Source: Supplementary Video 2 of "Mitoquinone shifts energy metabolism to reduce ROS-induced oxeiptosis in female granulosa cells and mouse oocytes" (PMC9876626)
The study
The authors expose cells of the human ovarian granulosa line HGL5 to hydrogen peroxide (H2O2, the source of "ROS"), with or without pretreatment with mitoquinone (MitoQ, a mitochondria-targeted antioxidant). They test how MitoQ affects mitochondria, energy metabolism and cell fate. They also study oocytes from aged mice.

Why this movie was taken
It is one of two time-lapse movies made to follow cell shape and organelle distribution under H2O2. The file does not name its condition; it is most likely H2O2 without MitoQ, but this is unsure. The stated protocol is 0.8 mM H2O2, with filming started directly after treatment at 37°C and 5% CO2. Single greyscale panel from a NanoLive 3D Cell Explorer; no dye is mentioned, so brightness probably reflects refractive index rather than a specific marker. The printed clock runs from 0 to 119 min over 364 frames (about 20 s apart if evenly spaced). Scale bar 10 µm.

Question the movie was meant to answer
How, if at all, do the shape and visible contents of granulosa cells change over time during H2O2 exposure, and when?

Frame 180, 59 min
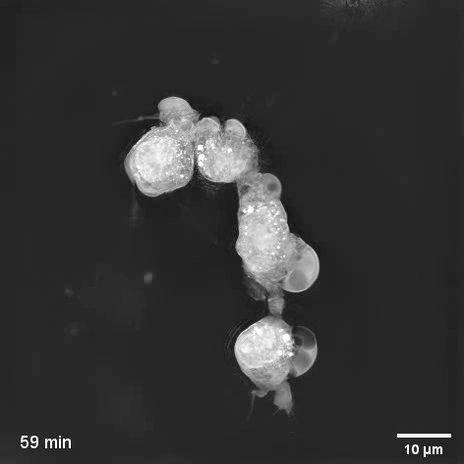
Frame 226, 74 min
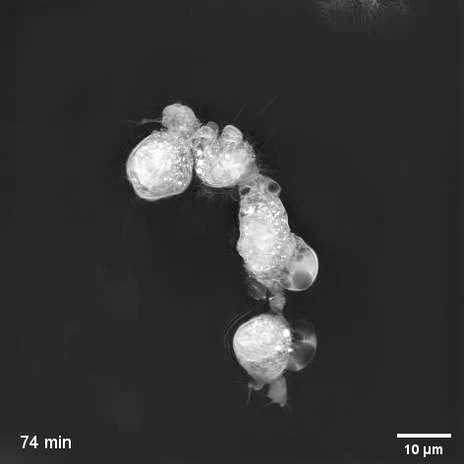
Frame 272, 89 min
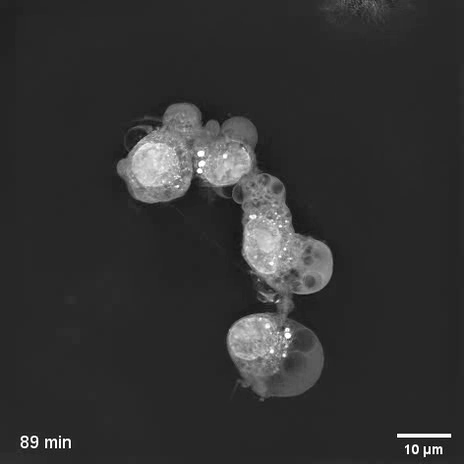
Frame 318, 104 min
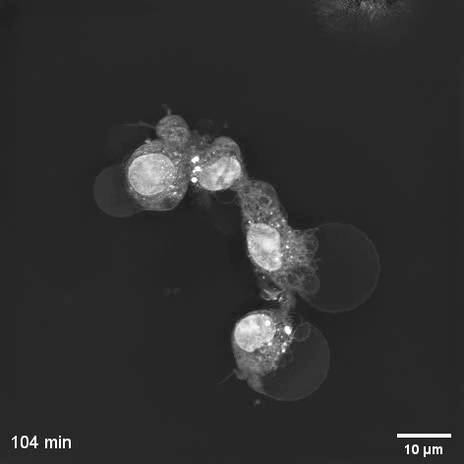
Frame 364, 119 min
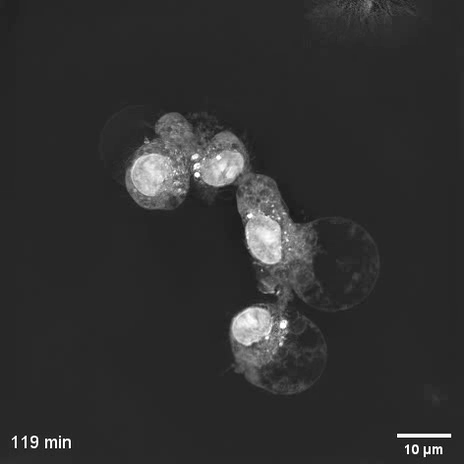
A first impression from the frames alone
Four cells lose cytoplasmic density almost together after a quiet period. Seen: all four bodies are dense at 85 min and pale by 88 min, after more than ten nearly static minutes; ballooning then staggers from cell to cell. Independent failures would not be expected to fall within about a minute in cells of different shape and history. Inference: a shared threshold (ATP loss, lipid peroxidation), a signal spreading along contacts, or an outside disturbance. Background and the brightest granules do not change, so a pure contrast shift is unlikely. Four cells in one field are too few to tell these apart.

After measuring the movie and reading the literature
Four dying cells swell and fade nearly together
In one movie, four of four touching ovarian granulosa-line cells under hydrogen peroxide began to swell and lose optical density within roughly half a minute to a minute and a half of each other, but why they did so together is untested, and an outside disturbance or recording pause cannot be excluded.

The decisive tests cannot be run on this material: there is no event log, membrane dye, isolated cell or second peroxide-only field. What follows is one event in one field of four touching cells.

Figure 3D labels this field ROS, so it is peroxide without MitoQ. The cells pull in, round up and bleb, then from about 66 to 85 min their total area hardly changes. Then all four fail nearly together. Over frames 265-267 brightness falls 8-12% in six of six regions, against quiet noise of 0.5-1.5%. The step into frame 265 is the largest fall shared by all four cells between frames 200 and 290. Onsets lie 0-2 frames apart by noise thresholds, 1.6 by fitted bend and up to 4 by the most permissive criteria, or 0-80 s. Footprints grow in the same frames, by 5-21% by frame 268, and new thin-walled blebs appear. Background and an object at the field edge stay steady. So the observation stands.

In each cell this looks like water entry and leakage, as in peroxide necrosis and lytic death seen by phase imaging. That is inferred, because cell height and leakage were not measured.

Why together is open. The same cells retracted up to 33 frames apart, so close timing is not their habit. A reactive-oxygen death wave at 5.5 micrometres per minute would need several minutes for this chain, and no direction is resolved. But three results speak against a purely cellular signal. Fibres on the glass, already fading, lose most of their remaining contrast in exactly the frame of the sharp step. In that frame patches in three of four cells shift the same way, although the fourth and nearby debris do not. And small shared brightness dips occur at other times, including frame 260, so part of the early drift may be instrumental. A flow, temperature or medium disturbance, or an unrecorded pause, fits; the regular clock cannot exclude it. Against a splice, decline begins before frame 265 and runs on smoothly.

The staggered ballooning that the first reader stressed is weak in my numbers: only the lowest cell has a clearly later second fall.

The paper describes growing bubbles but, in the passages and figures opened, not this joint step. The MitoQ movie cannot test it. What is left as new is the tight timing in four of four cells, in need of replicates before any mechanism is claimed.

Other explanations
Common intrinsic timer (same dose, same energy collapse), about 30%. For: parallel brightness rise to the plateau. Against: retraction peaks in the same four cells lie 33 frames (11 min) apart (86, 91, 96, 119; the low-cell peak is weak), so a 0-4 frame spread is tight for the same cells. The chance figure in a check (P about 0.0003, 60-frame window) was chosen afterwards and assumes independence; not used as proof.
Fast signal through contacts, or one coupled or incompletely divided unit, about 20%. For: chained cells. Against: brightness and area give different orders; no direction resolved.
Slow ROS or contact trigger wave, about 5%: at 5.5 um/min, 239 px, about 44 um by the printed bar, would take about 8 min (about 4 min from the middle) against 0-80 s seen. The figure legend's 25 um bar would lengthen this.
Pure imaging artefact, about 5%: small common-mode dips do occur, but new blebs and area growth in 4 of 4 cells need real change. Fibre fading alone could be optical, compression, or emptying of fibres joined to cells.

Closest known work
Nearest opened: PMC11639682, ferroptotic trigger waves at about 5.5 um/min that cross small gaps. Same: neighbours die in a coordinated way through ROS. Differs: slow and ordered; other cells and trigger.
PMC11947162 (opened): ferroptosis passes through membrane contacts; cites synchronous renal tubule necrosis. Differs: donor-to-neighbour spread.
PMC10657445 (opened): H2O2-induced necrosis with swelling and NINJ1-dependent permeabilisation. Same per-cell sequence; no neighbour timing in passages read.
PMC6994697 (opened): phase imaging of lytic death, blebs, swelling, steep mass loss; cells treated singly.
PMC11174527 (opened): holographic tomography of death types; no H2O2 necrosis or synchrony in passages read.
PMC7644276 not available, known only as a reference in a check.
Left as new: only the tight 0-80 s joint onset in one chain of four H2O2-treated granulosa-line cells, cause unknown.

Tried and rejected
Gain, contrast or lasting focus change: rejected. Order along the chain: measures disagree. Rigid jolt: not supported, but 3 of 4 cells share a +x shift in one frame. Background texture as disturbance marker: modest drop after 265, larger drops elsewhere, blocky compression; unusable. Missing-interval check from the clock: inconclusive.
Corrected from my first version: I had said that the later second phase is clearly staggered. Steepest second-phase falls are 270-274 (left), 273-275 (top), 271-273 (mid), 281-283 (low), so only 1 of 4 cells stands apart in brightness, and left and top partly continue the first fall. The first reader's 'ballooning staggers from cell to cell' is supported only weakly by my numbers. I also widened the spread from 32-40 s to 0-80 s, and noted that bright pixels did change.
The quiet period is real: area nearly flat from about frame 200 to 259, barring debris spikes, though low and top brightness drift down slightly before the step.

